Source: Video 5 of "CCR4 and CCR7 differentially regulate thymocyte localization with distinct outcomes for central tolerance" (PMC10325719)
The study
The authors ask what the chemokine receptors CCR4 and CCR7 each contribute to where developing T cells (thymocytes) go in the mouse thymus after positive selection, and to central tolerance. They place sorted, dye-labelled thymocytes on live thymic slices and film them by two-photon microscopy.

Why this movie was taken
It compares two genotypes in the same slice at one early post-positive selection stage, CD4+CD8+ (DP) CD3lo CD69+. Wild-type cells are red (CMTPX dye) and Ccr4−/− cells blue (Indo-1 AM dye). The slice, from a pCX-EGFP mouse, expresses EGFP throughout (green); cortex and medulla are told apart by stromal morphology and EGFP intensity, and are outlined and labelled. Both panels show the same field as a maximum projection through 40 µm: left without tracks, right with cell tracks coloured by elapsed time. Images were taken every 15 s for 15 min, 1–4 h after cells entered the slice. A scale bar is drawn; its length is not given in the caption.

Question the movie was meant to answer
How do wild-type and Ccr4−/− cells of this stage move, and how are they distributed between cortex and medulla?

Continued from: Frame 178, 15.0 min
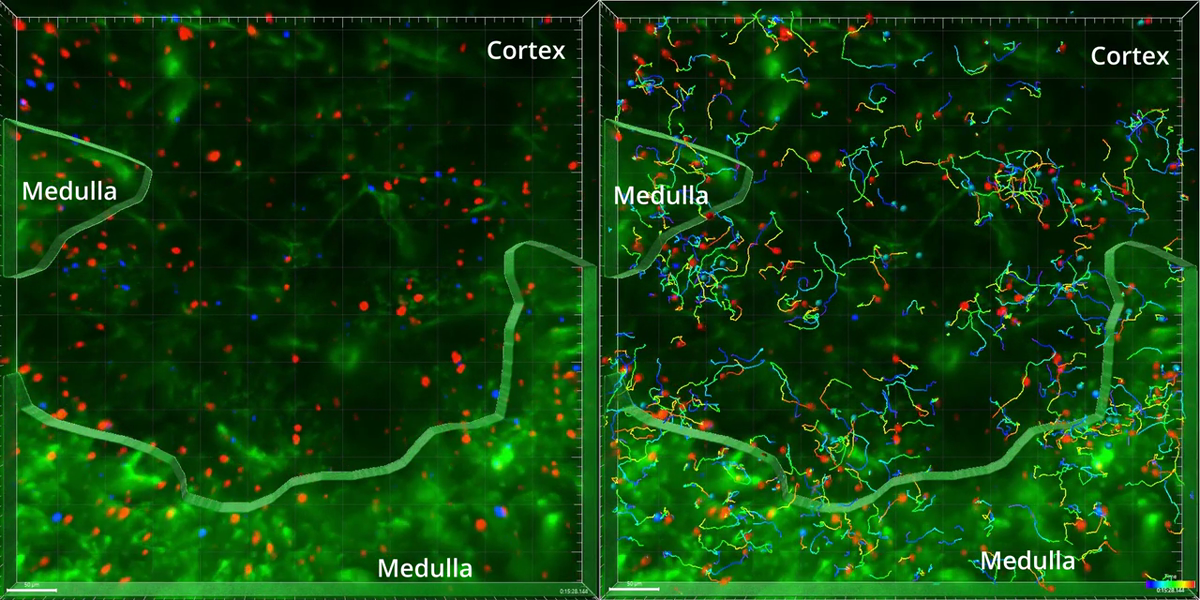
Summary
Recently selected thymocytes search living stroma by crawling and pausing. In the thymus generally, this search brings them to antigen-presenting cells, and chemokines bias them toward the medulla. From the first frame, both genotypes occupied cortex, border and medulla. While the EGFP stroma stayed still, a typical cortical cell moved about one diameter in 1.5 min, on winding paths without shared drift. Wild-type and Ccr4−/− signals met and parted repeatedly (one pair resolved at about 3.6 min; another formed at about 5.1 min). Wild-type cells in the upper cortex pressed into a tight chain at about 6–8 min, then loosened but stayed nearby. The clearest border crossings went outward: a wild-type cell from the small lobe (0.8–1.6 min), a Ccr4−/− cell from the large medulla (5.4–6.4) and a wild-type cell from the large medulla (8.2–9.4). A mutant straddled the small lobe's edge at 15.0. The overall distribution barely shifted. Times are frame labels; the on-screen clock runs up to about half a minute later.

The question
Movement: the movie shows no clear genotype difference. Median speed in cortex was about 6.5 µm/min for wild-type and 6.2 for Ccr4−/− cells, with similar path straightness (about 0.4); modest differences could be hidden by the few mutant tracks and by projection.

Distribution: wild-type cells were about 1.3–1.5 times denser in medulla than in cortex, Ccr4−/− cells about 1.1 times, as expected if CCR4 aids early medullary accumulation. With roughly 60 mutant cells per frame in one slice, this is not beyond chance (p about 0.4), and input is unknown. Bright EGFP is unlikely to explain it, since simulated Indo-1 spots were recovered about equally in both compartments. The crossings are too few to separate entry from retention.

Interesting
First, the clear crossings were exits, in both genotypes. Early medullary occupancy may be a two-way exchange, with CCR4 acting on retention as much as entry. Confidence is low, because the outline is drawn and depth is projected. Count entries and exits per genotype in 3D, with and without CCL17/CCL22 blockade.

Second, these cells are slow. Other work gives 12–16 µm/min after positive selection and 6–8 before it (PMC4528182), and the more mature CD4SP cells in a companion movie moved at about 9–10 µm/min by the same measurement. Fast motility may be acquired after this stage, although slice condition could contribute. Test stages side by side in one slice.

Third, some cells barely move for the whole recording, including a wild-type cell in the cortex beside the small lobe and Ccr4−/− cells in the large medulla. A wild-type and a Ccr4−/− signal also stay together just above the small lobe throughout. I am fairly sure of the arrest. It could reflect TCR engagement, adhesion, a phagocyte holding both dyes, or poor health. Ratiometric calcium imaging in both genotypes, with MHC blockade and a death marker, would separate these.

